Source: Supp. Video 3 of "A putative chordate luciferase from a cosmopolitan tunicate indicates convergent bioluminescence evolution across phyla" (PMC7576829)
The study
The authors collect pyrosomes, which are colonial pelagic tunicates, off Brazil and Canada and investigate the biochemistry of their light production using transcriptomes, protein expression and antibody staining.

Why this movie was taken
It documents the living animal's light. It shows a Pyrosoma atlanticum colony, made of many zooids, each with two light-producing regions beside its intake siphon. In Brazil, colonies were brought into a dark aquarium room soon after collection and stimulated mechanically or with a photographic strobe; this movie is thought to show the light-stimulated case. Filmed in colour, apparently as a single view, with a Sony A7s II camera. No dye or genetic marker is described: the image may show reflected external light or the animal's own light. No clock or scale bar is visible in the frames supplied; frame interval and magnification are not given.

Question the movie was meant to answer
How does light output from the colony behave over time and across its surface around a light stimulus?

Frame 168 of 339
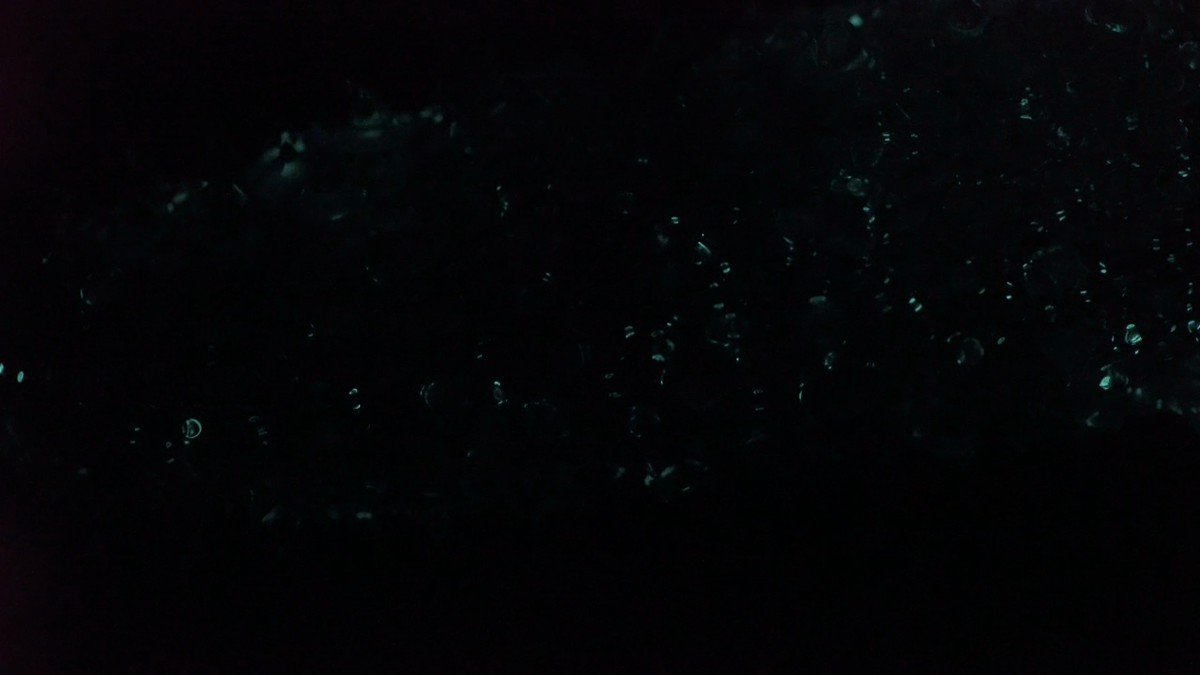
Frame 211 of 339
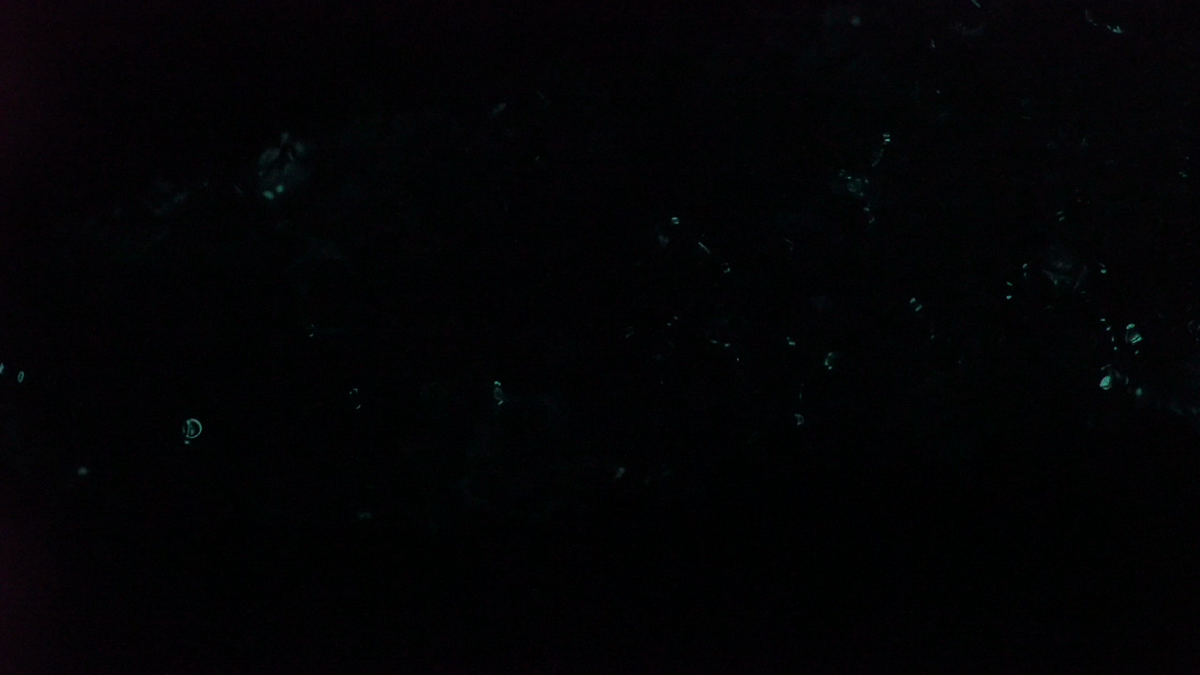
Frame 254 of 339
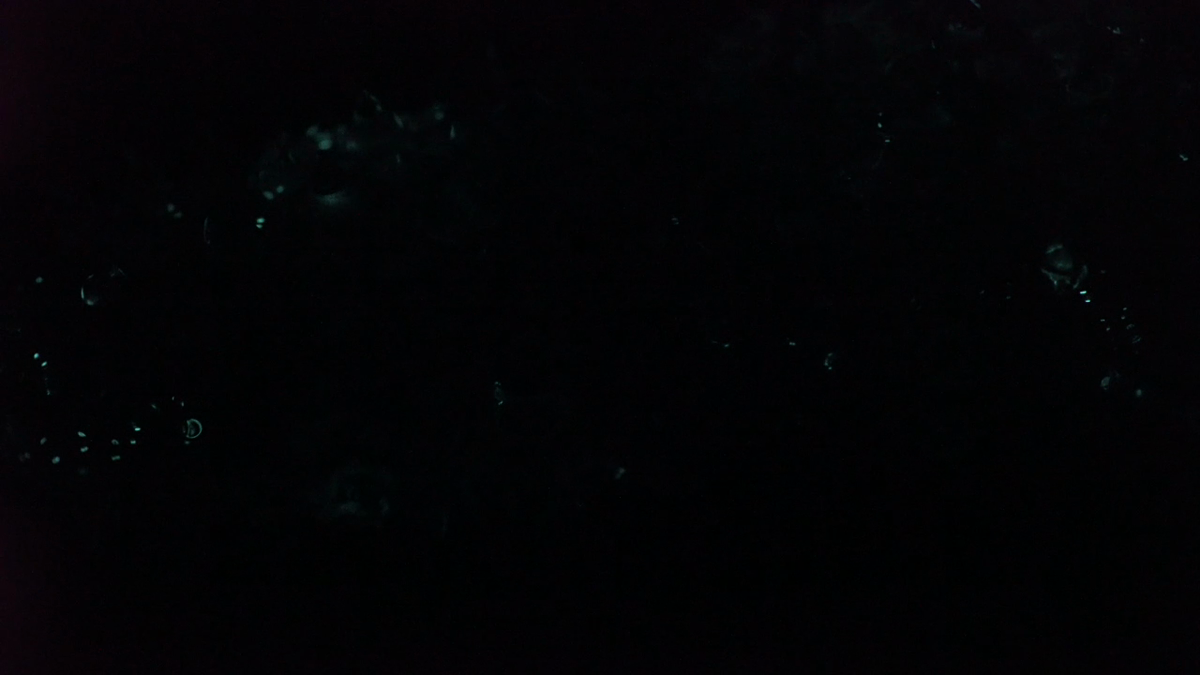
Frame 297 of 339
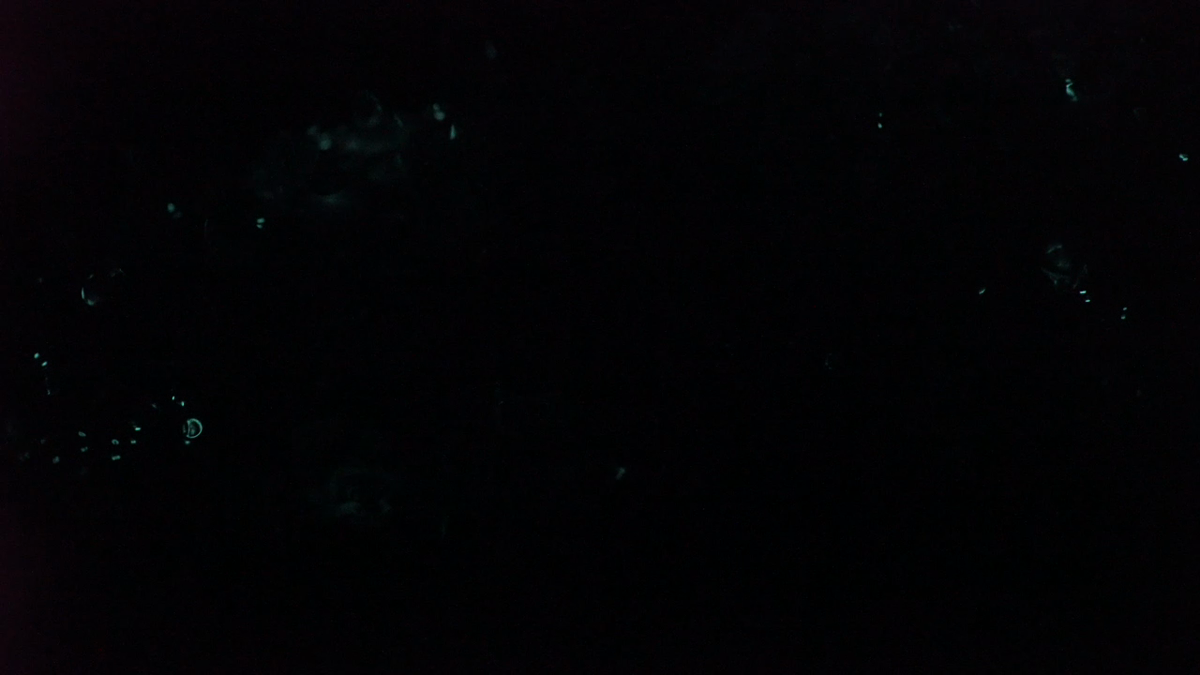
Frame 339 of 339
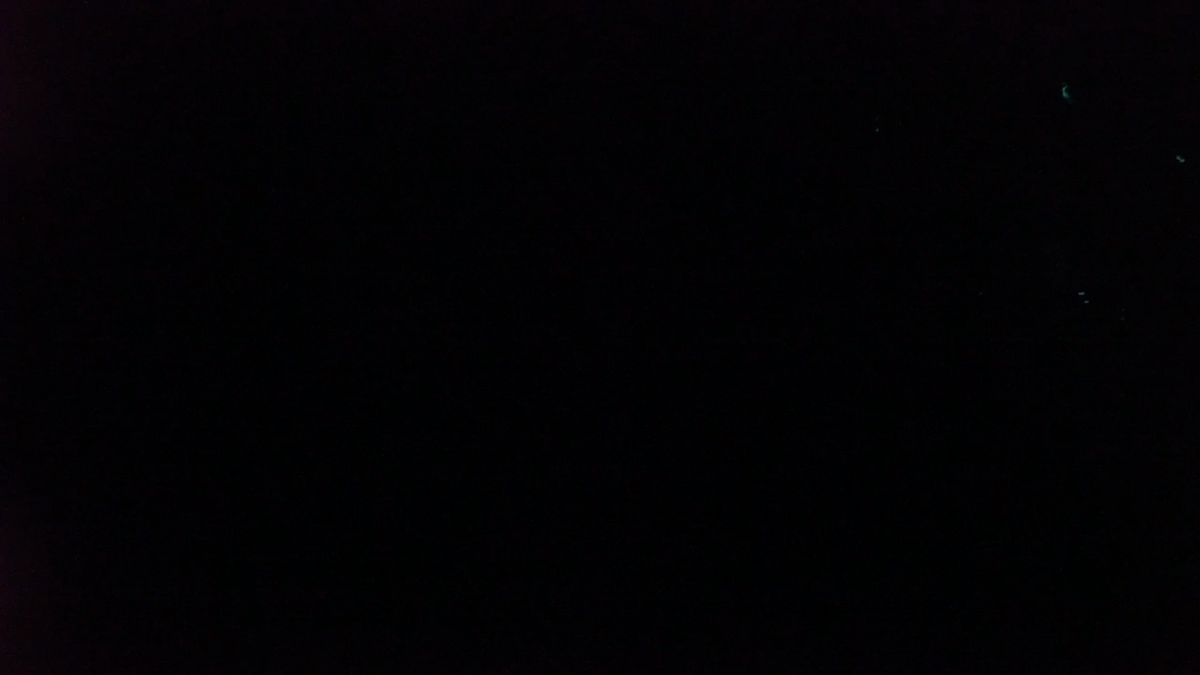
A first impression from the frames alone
Zooids that went dark fire again long after the lamp is off, with no visible new stimulus. Seen: after the colony has decayed to a few dozen sources, groups of organs that had glowed and then been dark relight from about frame 234. The notes measured a median dark interval of about 84 frames and a return to about 90% of the earlier peak signal. Inference: going dark did not exhaust the light chemistry, so active shutdown followed by re-triggering is likelier than substrate depletion. The colony can therefore produce a second bout rather than one decaying response. Whether the trigger is internal, light from zooids on the hidden side, or an unseen touch or flash is unknown. The background does not describe delayed second bouts.

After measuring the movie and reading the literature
Some darkened pyrosome organs relight, then stop together
In one pyrosome colony fading after a lamp went off, 51 of 926 light sources that were dark lit up again, mostly to near their earlier brightness, and at one end 37 of the 40 that relit then went dark within nine frames of each other.

A pyrosome is a tube of many small animals, each with a pair of light organs. A lamp goes off at about frame 12; the colony's own glow swells, then dies away. The first reader noted dark organs relighting late in the movie. This is real but concerns a minority: 51 of 926 dark sources, perhaps 26 independent groups because clear domes multiply one organ into several spots. The median dark gap was 76 frames and the median second peak 97% of the first; 34 of 51 reached at least 80%, and 4 stayed below half. None of 500 empty positions relit. The organs relight in place, with almost no drift and no visible cut.

Relighting is not special to this moment. There are 133 events at 127 of 992 sources, with earlier clusters near frames 46-62 and 150-174. The late ones begin at the denser end and upper margin before the extreme sparse end.

What caused it was not tested and cannot be from this movie. Background light stayed flat and lit organs moved no more than about 0.3 px, which argues against a room light or hard knock but not a gentle tap. Glow from the hidden side did not visibly come first, and relighting beyond close neighbours showed no clear spatial order (p=0.13). For the relit organs lasting exhaustion is unlikely; quick refilling is not ruled out. For the 875 sources that stayed dark, the movie says nothing.

A feature the reader missed is how the second bout ends. At the left end, 37 of 40 relit sources went dark within frames 303-311. Their stop times spread by 5 frames, against 24 in their first bout, and did not depend on when they had relit (r=0.01). One ringed dome, bright throughout, stopped with them. The right end does not support a colony-wide stop: 7 of 11 ended at frames 312-319, with no clear tightening, and two other long-lit sources were simply fading. A uniform fade is excluded. A disturbance, a modest change in playback speed, or a signal shared by neighbouring zooids remain possible from this single event.

The source paper uses the movie to show that light triggers light and plots no time course. It already describes modulated light and waves, and Huxley wrote of pyrosomes 'ever waning, ever-brightening'. What is added is organ-by-organ timing. Older physiology papers could not be opened and may describe repeat bouts. The next step is several undisturbed colonies, filmed on both sides with a clock and vibration logged.

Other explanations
1. Unseen touch, vibration or water movement (about 25%). Against: four of five continuously lit sources moved less than 0.2 px across frames 217-240; the fifth moved about 0.27 px and a sixth could not be measured. A gentle tap is not excluded.
2. Visible flash (about 5%). Against: background and left-edge colour stay flat over frames 220-260; a flash between exposures is not excluded.
3. Spontaneous or rhythmic firing (about 25%). For: onset clusters about 90-110 frames apart. Against: mostly different zooids, and only 6 of 992 sources had three bouts.
4. Artefact for the relighting (under 5%). Against: stable positions, 0 of 500 false relights.
5. Lasting substrate exhaustion in the relit organs (about 5%); fast replenishment after a temporary shortage (about 20%). The first is opposed by 34 of 51 near-full second peaks; the second is untested.
6. For the joint stop at the left end: an outside disturbance (about 35%), a shared stop signal (about 35%), or editing or local shading (about 15%). A global fade is excluded: source (621,469) is flat to frame 309 and right-hand sources outlast the left. A playback speed-up is not fully excluded: the right-hand decay steepens from 0.009 to 0.019 per frame across frame 300, though it was already steepening from 0.0006. About a twofold change would not by itself shrink the left spread from 24 to 5 frames.

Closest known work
Nearest paper opened: PMC7576829 (the source). Same: this colony, light triggered by light, 'modulatable' emission, waves between zooids at 2.1-4.1 mm/s cited from older work. Different: no relighting of darkened organs and no joint stop. PMC4632506 (opened by keyword): quotes Huxley's pyrosomes glowing 'ever waning, ever-brightening', so repeated waxing and waning is old knowledge; no timing of single organs. PMC10533100 (opened by keyword): Renilla, another colonial animal, gives flashes or a glow with superimposed flashes under adrenaline; controlled output, different phylum, drug-driven. PMC13245900 (abstract only): propagating waves in a sea pen after touch. PMC8084940 (opened, no match). The older pyrosome physiology that the source cites as refs 10 and 22 did not appear in my searches and could not be checked; it may well describe repeat bouts. What is left as new is only the per-organ timing: 51 of 926 relit, and the joint stop of 37 of 40 at one end.

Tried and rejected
Duplicate frames (none), cut or light change at the relight (none seen), colony movement (about 0.3 px at most), diffuse glow leading the organs (not seen), a spreading relight wave (p=0.13, not supported). Withdrawn from my first draft: the claim that continuously lit organs in general stopped with the cohort. Of five never-dark sources, three are spots of one ringed dome, which dimmed near frame 250 and recovered, and two were in slow decline. Also withdrawn: a pixel scale from the 511 micrometre figure, because Figure 5 shows that structure is a disc under the siphon, not one luminous spot, and the claim of a joint stop at the right end. The left-end gradient in stop time is weak (R2 0.35). The joint stop, neighbour test and onset clusters were found after looking at the data. The first reader's 84 frames and 90% compare with my 76 frames and 97%.

